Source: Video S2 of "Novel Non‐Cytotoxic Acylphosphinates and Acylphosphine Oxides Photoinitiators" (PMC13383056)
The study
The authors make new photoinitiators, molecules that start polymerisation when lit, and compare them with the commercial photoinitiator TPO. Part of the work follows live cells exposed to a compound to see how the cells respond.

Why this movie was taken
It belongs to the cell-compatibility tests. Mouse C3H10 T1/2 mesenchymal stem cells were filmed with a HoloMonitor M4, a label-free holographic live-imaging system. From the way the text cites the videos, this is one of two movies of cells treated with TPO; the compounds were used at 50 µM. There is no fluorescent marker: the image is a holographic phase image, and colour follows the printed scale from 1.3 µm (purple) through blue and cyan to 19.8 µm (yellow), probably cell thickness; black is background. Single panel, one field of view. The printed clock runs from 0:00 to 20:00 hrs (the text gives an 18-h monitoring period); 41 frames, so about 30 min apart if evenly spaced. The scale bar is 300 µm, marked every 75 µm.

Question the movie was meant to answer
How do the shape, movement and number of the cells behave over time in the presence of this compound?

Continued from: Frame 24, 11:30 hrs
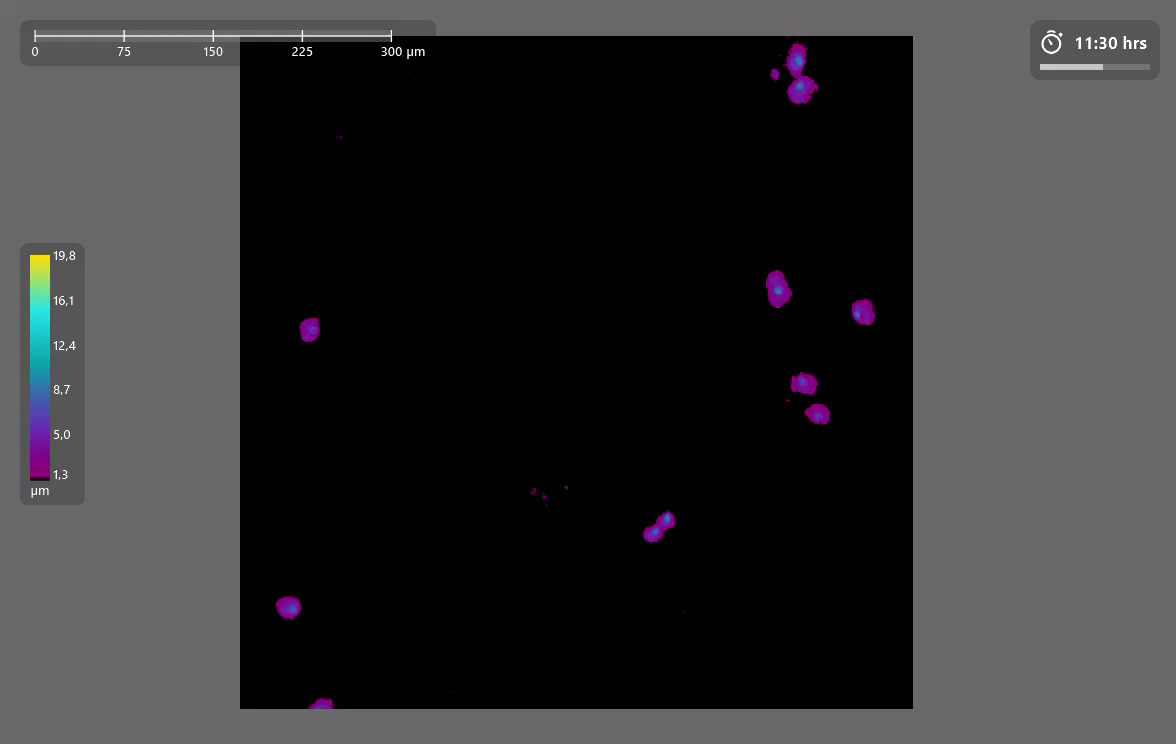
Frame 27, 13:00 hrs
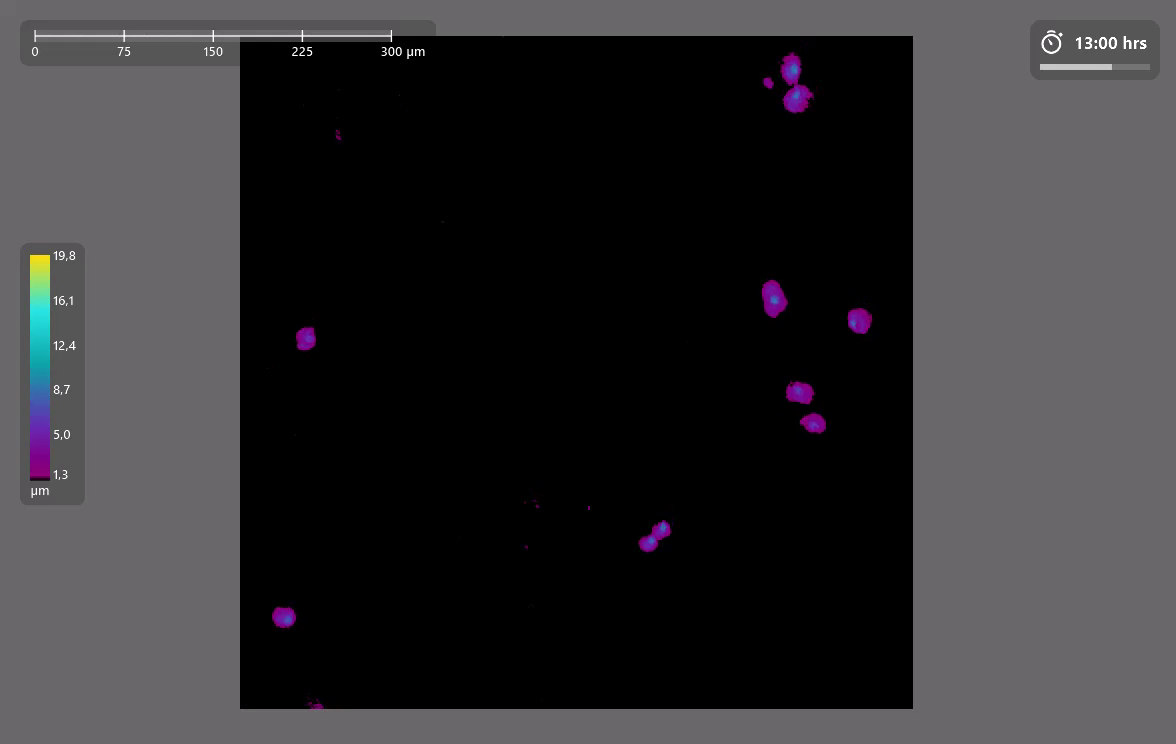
The cells remain arrested, with no sign of recovery. All ten cells fully in view shift together by about 9 µm, mostly in the last half-hour, and keep their spacing, so the field moved rather than the cells. The same shift carries the eleventh cell almost out at the lower edge, which is not a loss.

The small body beside the upper pair now moves with its neighbours, apart from a few micrometres of wobble. This supports the idea that it settled or stuck. A faint speck near the lower pair, if it is the same one throughout, drifts relative to the cells, so loose material can still move past cells that hold their positions.

Cell edges only flicker and the dense cores persist without further loss of phase signal. That is expected if the cells emptied most of their soluble contents early and are now dead, although arrested living cells cannot be strictly excluded. Thirteen hours without a visible division or lasting respreading is poor behaviour for this line.

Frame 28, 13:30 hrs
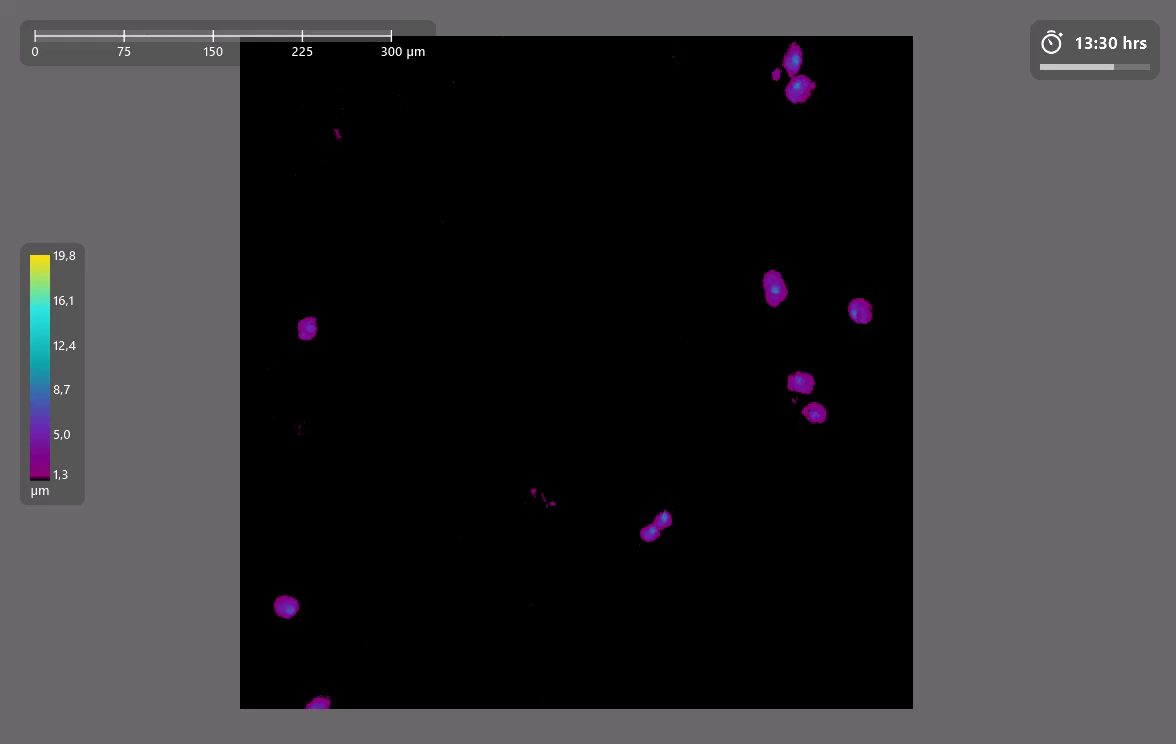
The cells stay arrested: none respreads, crawls or divides. All ten cells fully in view move together by about 9 µm and keep their spacing, and the eleventh comes back partly into view at the lower edge. This roughly reverses the previous shift, confirming that the field moved and that the cell was never lost.

The small body beside the upper pair moves about 6 µm closer to it, so it is probably only loosely held. The tiny fragment near the two right-hand neighbours, seen before at 11:30, is visible again between them and could be a shed piece of cell or stuck debris. The wedge-shaped cell shows a pinhole near its edge, close to the display threshold, so it is not good evidence of blebbing or breakdown.

The dense cores and summed phase signal do not change, so no new leakage is visible after the early loss. Some faint specks stay at fixed places while the cells shift, so these are background signal; they differ from the loose specks that change position.

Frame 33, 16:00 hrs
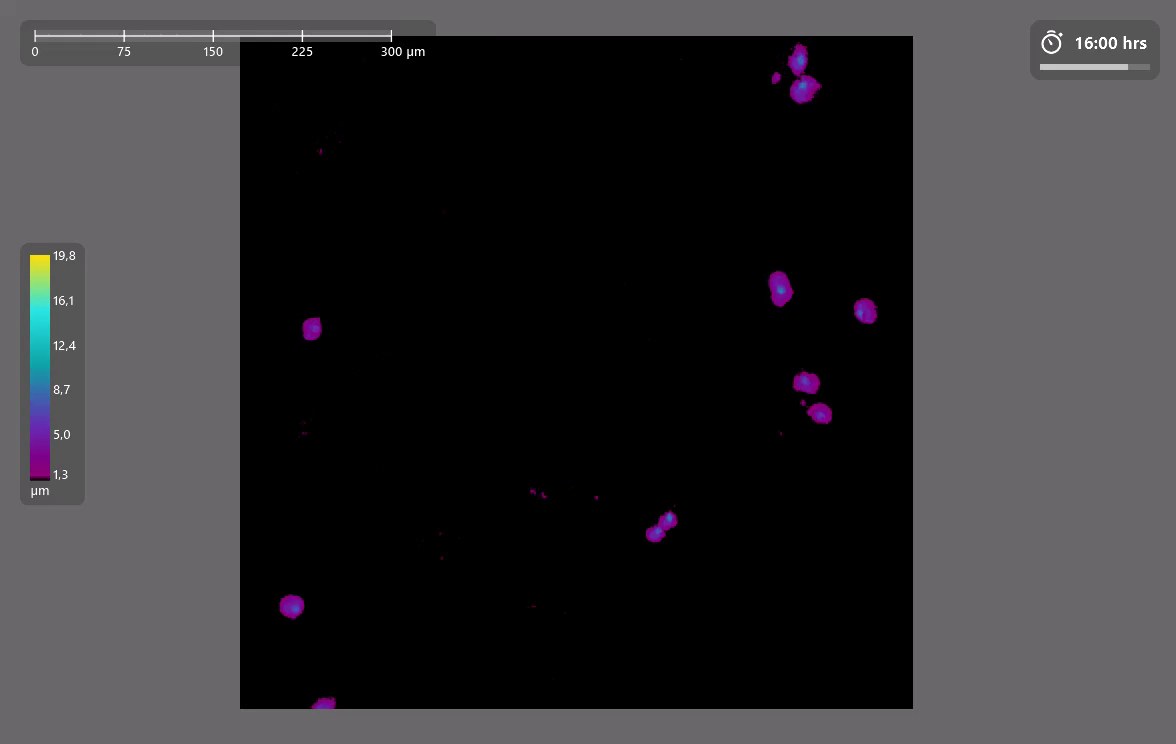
The cells stay arrested for another two and a half hours, with no recovery and no further change. All eleven remain, including the one cut by the lower edge. They shift back and forth together by a few micrometres while keeping their spacing, so the field moves and no cell crawls. The lower pair is still joined, and both the dense cores and the summed phase signal are steady. A living cell would be expected to alter its outline or mass over this time, so cells emptied early and now dead fit best; living but fully inhibited cells remain possible.

The fragment between the two right-hand neighbours recurs and stays close to them. It could be a shed piece of cell or stuck debris. The pinhole in the wedge-shaped cell does not persist, consistent with threshold flicker. The small body wobbles a few micrometres beside the upper pair, consistent with loose attachment.

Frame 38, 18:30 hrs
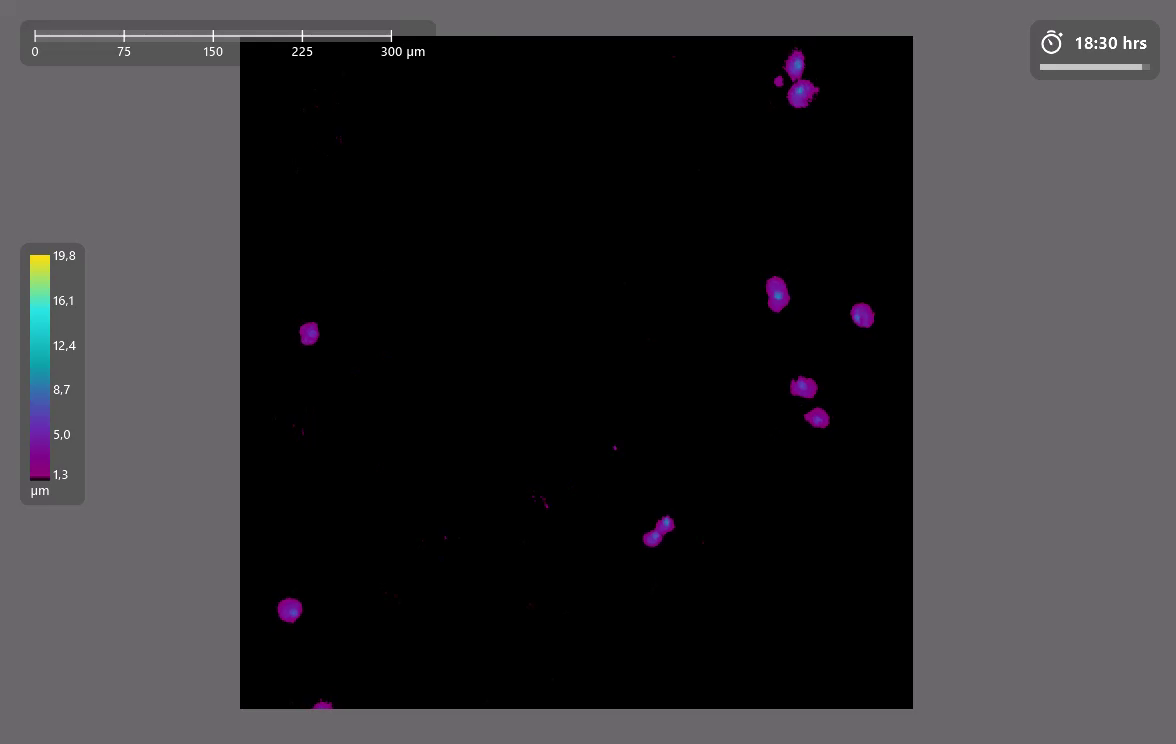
The cells stay arrested through another two and a half hours: all eleven remain, and none divides, crawls or respreads. They shift together by about 4–5 µm, mostly in the last half-hour, so the field moves and takes the eleventh cell further over the lower edge. The lower pair remains joined, and the dense cores and summed phase signal are unchanged. The remaining material is therefore stable, as in cells that lost their soluble contents early; it does not show that the membranes are whole.

The one local change lies between the two right-hand neighbours. The fragment there fades by 16:30 and is gone from 17:00. It may have stuck to a cell edge, thinned below the display threshold or drifted off; nothing shows uptake. The lower neighbour keeps the wedge shape it has had since about 4:30, and its tip only flickers in sharpness, so it is not putting out a new protrusion.

The small body beside the upper pair still wobbles, as loosely held debris would.

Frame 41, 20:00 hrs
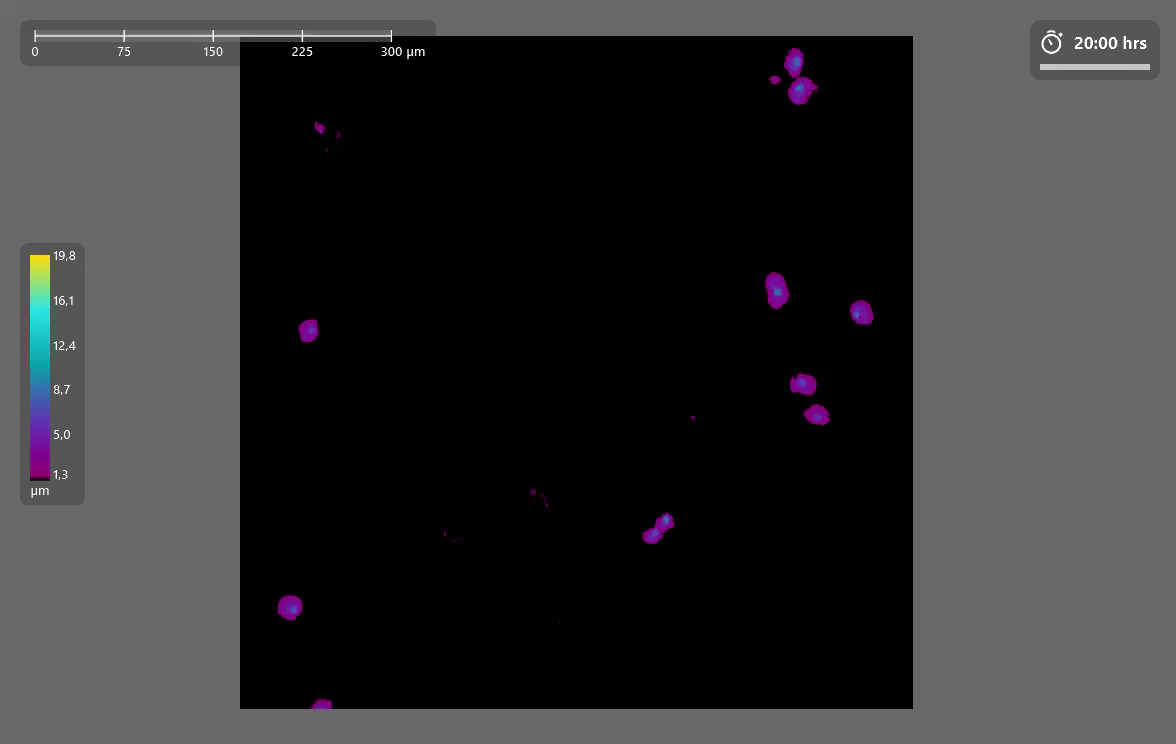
The cells end the movie as they have been since about 6:30: rounded and stationary. All eleven remain, keeping their spacing while the field shifts by a few micrometres. None divides, crawls or respreads, and the wedge shape of the lower right-hand neighbour flickers at its tip without changing.

A speck in open space, probably the same one throughout, travels about 70 µm relative to the cells, moving faster in the last hour. This supports slow flow past cells that are held by residual adhesion or their weight. A fragment about 8 µm wide appears far from any cell at 20:00, more likely drifted in than freshly shed.

Over 20 hours, the cells lost their spindle shape within 30 minutes, lost roughly half or more of their summed phase signal within about three hours, and then stopped changing. That fits acute cytotoxicity with leakage of the cytosol better than a reversible block of movement or division. This movie alone cannot name TPO as the cause. An untreated control would test it, and a membrane-integrity dye or washout would separate dead cells from inhibited ones.

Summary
C3H10T1/2 cells hold their spread shape through integrin adhesions, actin protrusion and actomyosin tension, and they must round up and respread to divide. Here that system fails early and in two steps. First, polarised cells withdraw their processes and round by 0:30, most of them with their contents still inside. Second, mainly between 0:00 and 1:30, each fully visible attached cell loses phase signal, reaching about 50–60% below its own peak by 3:00. Cell areas mostly shrink, so spreading does not explain it; leakage of cytosol probably does, leaving a dense, probably nuclear, core. One cell lengthens at 1:30, but it is losing signal and is not recovering. Adhesion is weak and uneven: by 4:00 a cell, probably this one, has been carried about 225 µm while its neighbours mostly stay put. From about 6:30 to 20:00 the cells stay compact, keep their spacing and lose little more signal. Eleven cells remain and no division is seen. They are probably dead but still stuck to the dish.

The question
Largely answered. Shape changes first: polarised cells at 0:00 are rounded by 0:30. Movement is mainly passive displacement between about 3:00 and 5:00, then near-complete arrest, with residual steps below 1 µm per half-hour. Number holds at eleven visible cells from 3:30 onward, after one loose cell drifts out and another enters or re-enters. The paper's other movies help with cause. Video S1, probably the second TPO movie, shows the same rounding, loss of signal and arrest. In Videos S3 and S4, whose treatment is not labelled but is probably other compounds, cells stay spread; in S4 they move about 5–13 µm per half-hour and show rounding and apparent division. Imaging or handling common to the set is therefore an unlikely cause, and TPO is the likely one. None of these movies is a known untreated control, and none has a viability stain.

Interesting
First, the lost signal. Summed phase follows dry mass, so water entry alone should not halve it. A round, loosely held cell kept its signal through 1:00 as the others dimmed, and two isolated cells in S1, displayed down to zero thickness, lost about 40% even within wide circles around them. Leakage is therefore more likely than hidden thin margins or calibration drift. Confidence is moderate to high for mass loss, moderate for membrane rupture; propidium iodide and LDH release would test it.

Second, rounding comes within 30 minutes and loss of contents within about three hours, probably too fast to need new gene expression. The spread cells mostly round before they empty, so loss of adhesion may precede membrane failure in them. I am confident of the timing, not the mechanism. Faster filming with an adhesion reporter and a membrane-integrity dye would help.

Third, the lower pair stays joined for 20 hours. In S4, an apparent newly divided pair flattens within about half an hour, so a pair of healthy daughters should not look like this. It could be daughters killed soon after division or simply stuck neighbours. Confidence is low; midbody and DNA staining, with earlier filming, would distinguish them.

